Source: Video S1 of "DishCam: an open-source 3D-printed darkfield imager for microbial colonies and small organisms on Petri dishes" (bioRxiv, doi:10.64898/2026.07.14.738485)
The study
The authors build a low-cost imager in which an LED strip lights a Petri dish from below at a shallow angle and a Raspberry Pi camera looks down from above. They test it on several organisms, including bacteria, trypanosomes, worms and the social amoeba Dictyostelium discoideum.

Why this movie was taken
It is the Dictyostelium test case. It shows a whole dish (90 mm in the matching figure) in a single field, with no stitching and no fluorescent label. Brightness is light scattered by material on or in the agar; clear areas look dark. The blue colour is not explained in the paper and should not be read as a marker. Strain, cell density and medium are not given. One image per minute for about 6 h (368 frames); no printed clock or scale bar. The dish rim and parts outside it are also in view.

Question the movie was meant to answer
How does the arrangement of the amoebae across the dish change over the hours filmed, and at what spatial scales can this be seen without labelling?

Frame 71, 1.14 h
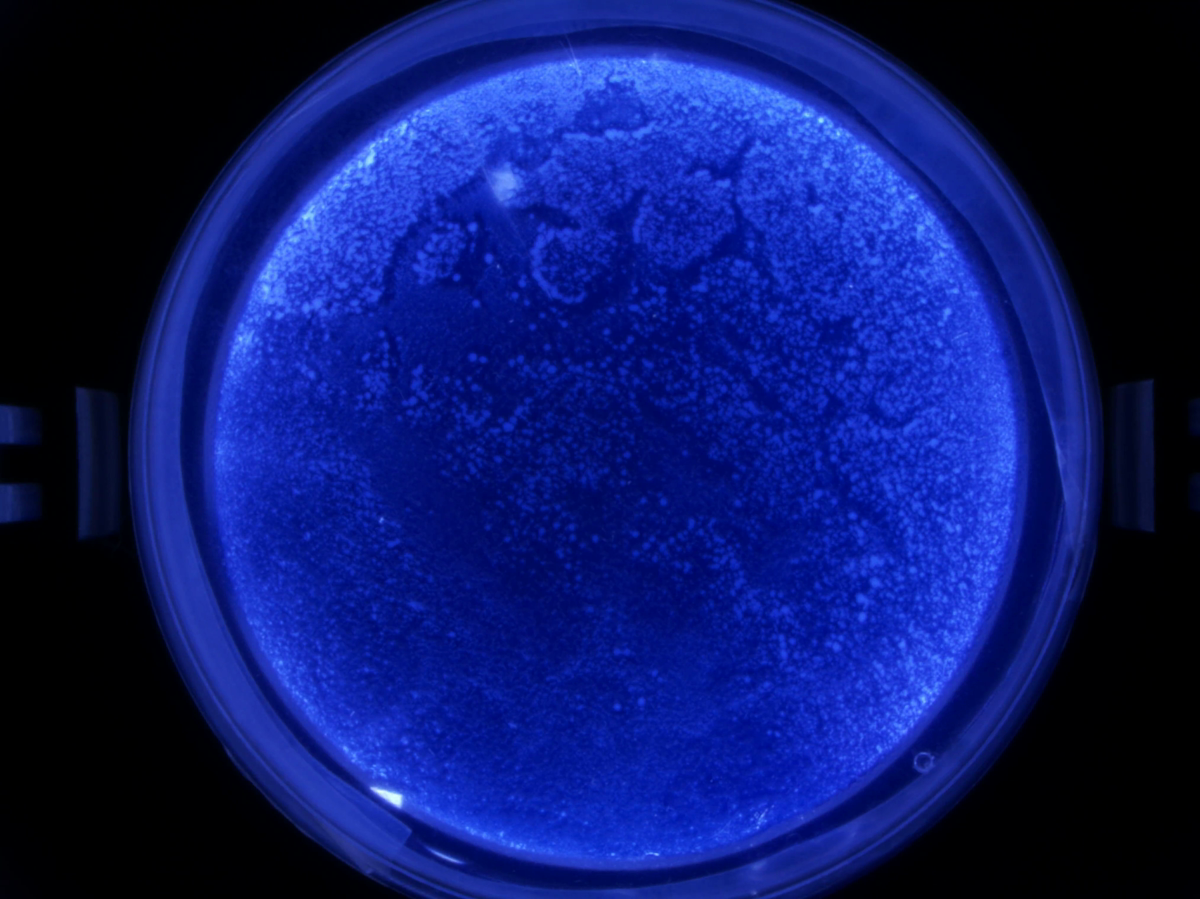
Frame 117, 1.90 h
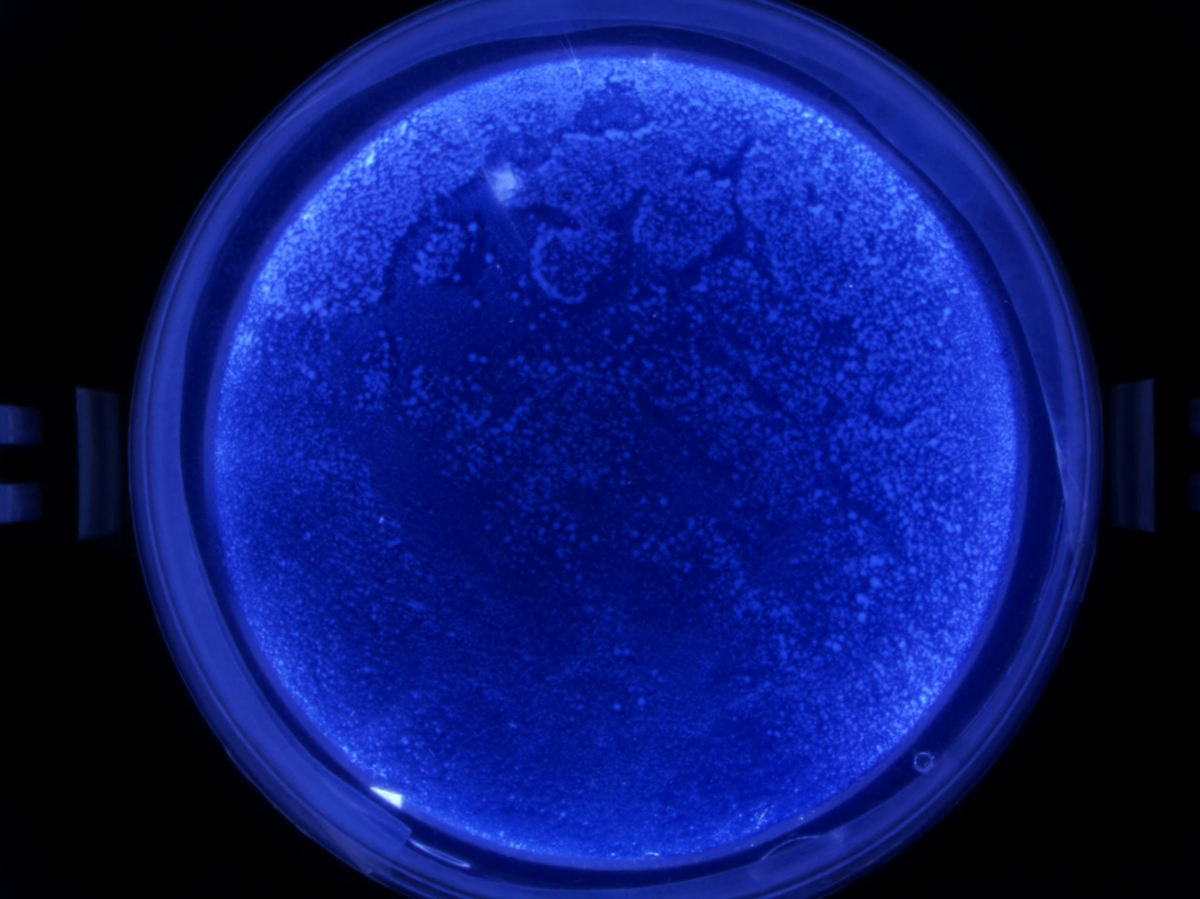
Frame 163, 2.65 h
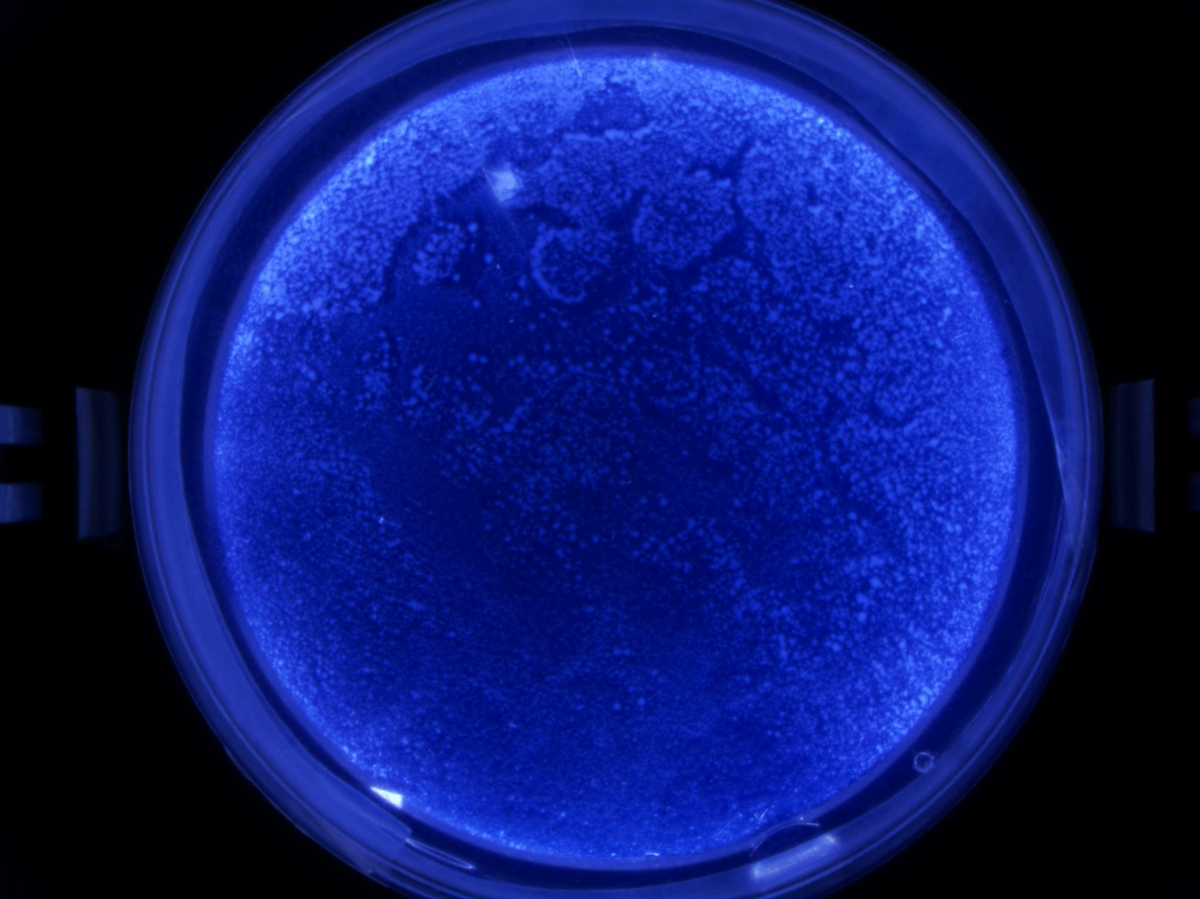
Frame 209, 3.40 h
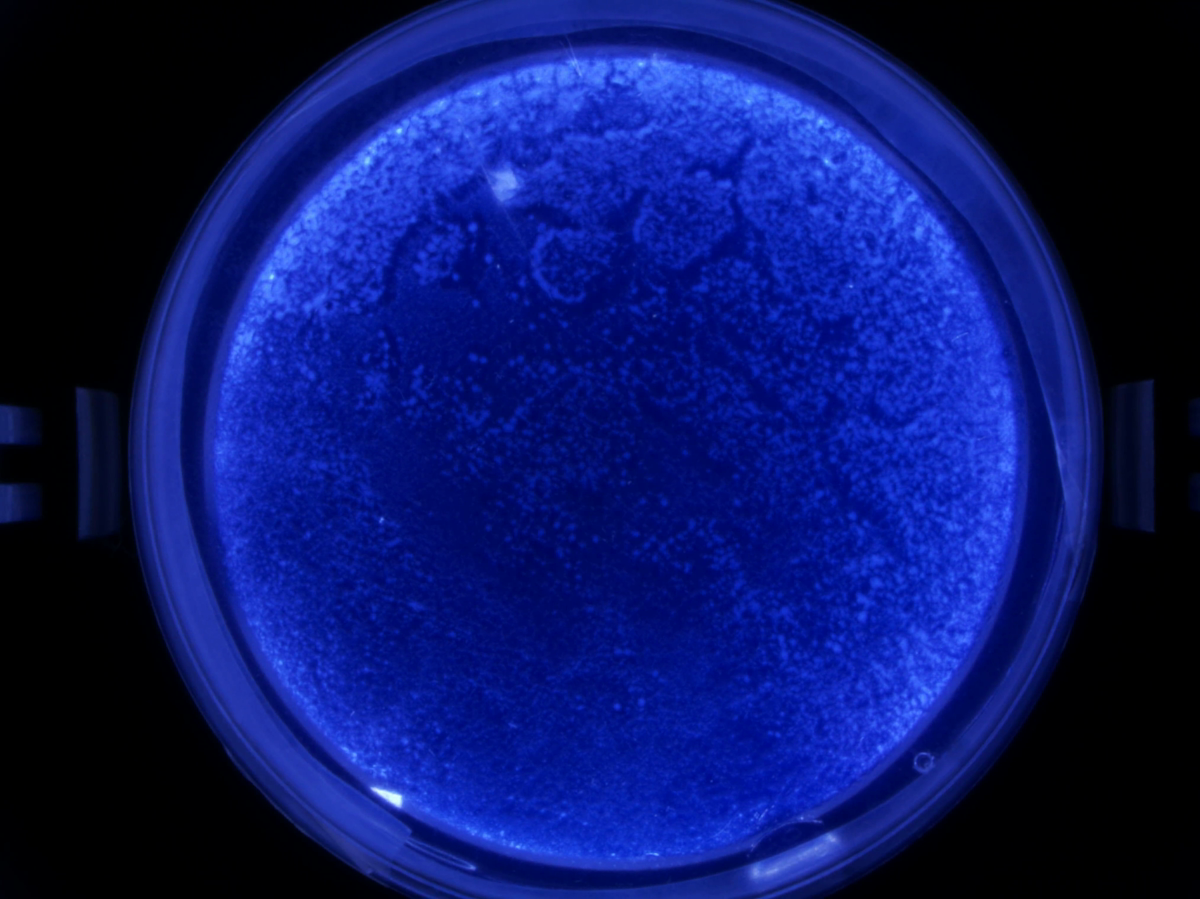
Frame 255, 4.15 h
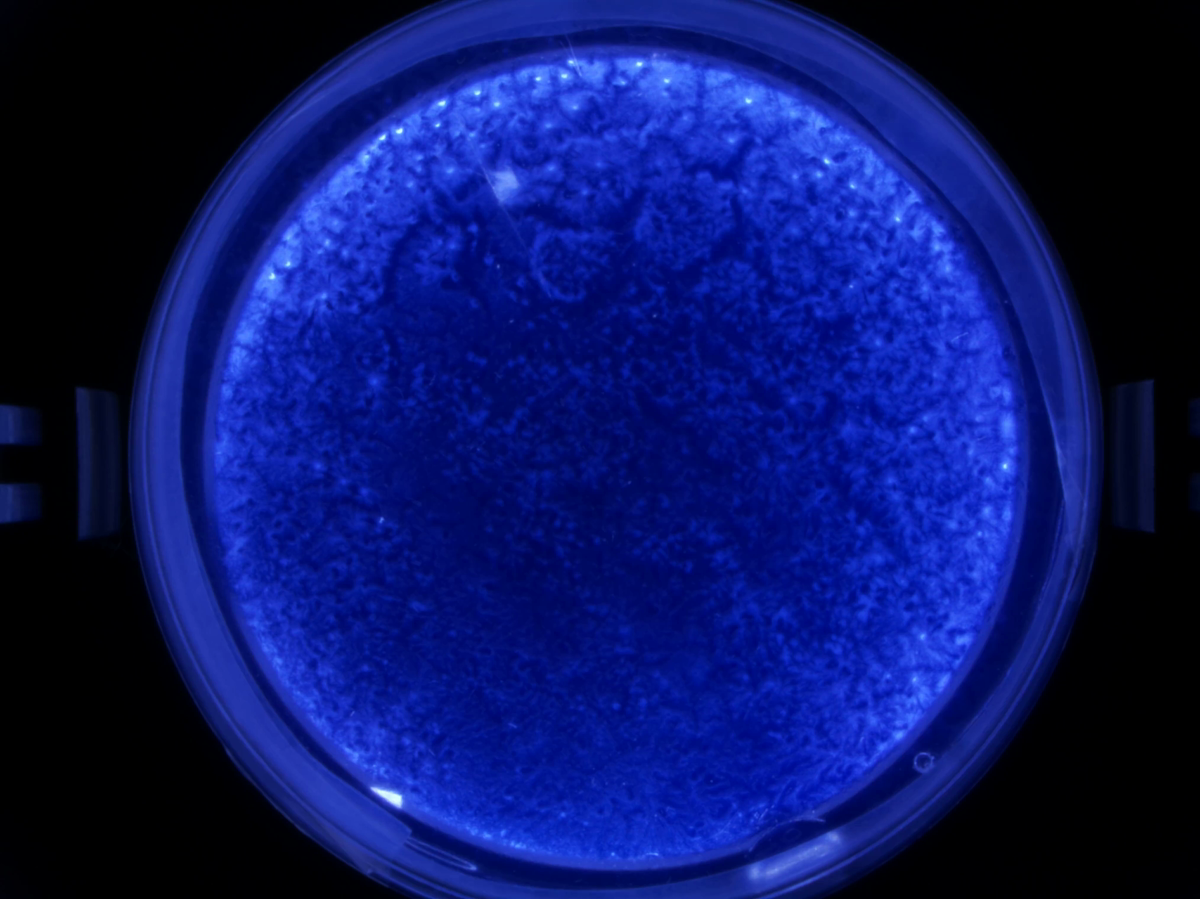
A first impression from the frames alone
A dish-wide clock gradient: the interval is shortest where aggregation later leads. Measured in the notes: at about 2.3 h the interval is about 8.5 minutes near the leading rim, about 10 in the middle and 11 to 12 at the opposite rim. Bright centres later appear first where the interval is shortest, and the opposite rim forms few despite edge light. Period does not depend on brightness, so this is better evidence than brightness for a true developmental lag. Inference: local density, starvation time, or a temperature or humidity gradient sets the local stage, and wave period may forecast the local time of streaming.

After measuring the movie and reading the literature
Wave interval is longer at one dish rim
In one dish of starving social amoebae, signalling waves passed about every 9 minutes at the top rim while they still took 11 to 12 minutes at the bottom rim, and within about an hour both had shortened to nearly the same interval, but where waves were faster predicted only weakly where cells gathered first.

What cannot be tested comes first: this is one unrotated dish with no density or temperature record, so the cause of any regional difference is open, and the film has no biological repeat.

The difference itself is real. Starving Dictyostelium cells relay cAMP pulses as waves that alter light scatter; here they appear as travelling bands in time-filtered pixels. At about 2.3 h all 22 measurable bottom-rim tiles have a longer interval than the top-rim median, and 18 of 22 exceed the middle's. Pooled values are 8.8 min at the top, about 10 in the middle and 11-12 at the bottom. Weak signal does not explain it. By coherence only the bottom rim is clearly different, and the sides and middle agree. A sparse area above the centre is also slow. It is a patchy lag with a late bottom rim, not a smooth slope across the dish.

It is also temporary. The interval shortens from about 13-14 to about 7.4 min, and top, middle and bottom nearly meet by the window centred at 3.4 h. The bottom passes 10 min about 23 min after the top (14-31). A local developmental lag is the simplest reading. Density is a plausible reason, since brighter blocks are faster (rho -0.57 over 38 blocks), but edge light and temperature are mixed in, and condensation clears last at the bottom.

The first reader's larger claim, that local interval forecasts local gathering, holds only weakly. Early pattern change does follow interval (rho 0.56 at the 10% level over 38 blocks), but this falls to 0.09 at half change and to 0.34 or less without the bottom rim. Injecting the measured lag in full would have produced 0.89-0.93 in tiles, where 0.45 was seen, and 0.19-0.35 in centres, where 0.03 was seen in 311 centres. Between the two rims a condensation delay of 19 min [2-28] remains, so a coarse link is likely and a fine one is not shown. I first read a 10-min delay as the dish falling into step; a control showed that my measure shrinks delays, and I withdraw that evidence.

The temporal course and the lateness of sparse samples are published from darkfield wells (PMC2323234), and a period requirement for migration from microscopy (PMC10027319). The source paper shows spirals in the upper dish only and no timing. What is left is a map of the lag within one whole dish.

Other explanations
1. Weak bottom signal biases the period long: about 5%. Noise injection, synthetic recovery and coherence argue against.
2. Lasting difference in centre frequency set by density, not stage (model PMC6408547): about 15%. For: brightness correlation. Against: near convergence.
3. Wave feedback, with spirals tightening earlier at the top (PMC10027319): about 35% as the mechanism within the lag. Fits similar wave onset; spiral cores were not tracked, so untested.
4. Temperature or drying: about 30% as contributor. For: condensation clears last at the bottom (median frame 11 v 7 at the top), and initial fog correlates with period (0.59, though scaled by brightness). Against: the right side also clears late but is fast; partial correlation of clearing time only 0.2-0.3, later about 0.
5. Fixed position in the imager or light heating: cannot be excluded with one unrotated dish.
6. Codec or illumination flicker: unlikely (rim control, travelling bands).

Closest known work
NEAREST: PMC2323234 (passages opened). Darkfield difference imaging of wild-type AX4; wave period falls smoothly from about 15 min, levels off, then stops when cells migrate; late wave onset mainly in low-density samples. Same course and same density trend; it averages each well and compares wells. Left as new: the lag mapped between places inside one whole dish.
PMC10027319 (passages opened): period falls during development; collective migration begins below a period of 4.5 min; wave feedback rather than density explains the fall. Differs in scale (microscope field) and in the period reached.
PMC6408547 (passages opened): model; centre frequency depends on density and faster centres dominate.
PMC2699541 (passages opened): model; cells' places on a developmental path set where waves start.
Brimson et al. 2025, cited by the source: not found by search, not opened.

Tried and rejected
Contrast-threshold onset tracks period strongly (rho 0.79) but follows contrast, so not used. Simple contrast and decorrelation times were often undefined. Hinge fits of pattern speed hit the fit boundary; they correlated with period (0.43-0.68), while the 25% speed level was 208/208/207.5 for top/middle/bottom. Global changes near frames 249 and 301-302 disturb late measures. A check shows period lag exceeding centre lag (P 0.011-0.018), but the centre measure shrinks true delays, so this is withdrawn; the delay control inside a check was itself miscoded (no delay applied) and was replaced by a check. 'The opposite rim forms few centres' depends on threshold: 55 v 17 at a high contrast step, 96 v 86 on near-equal area at a lower one, bottom ones half as strong (0.29 v 0.15). One script failed on syntax, one part-way.

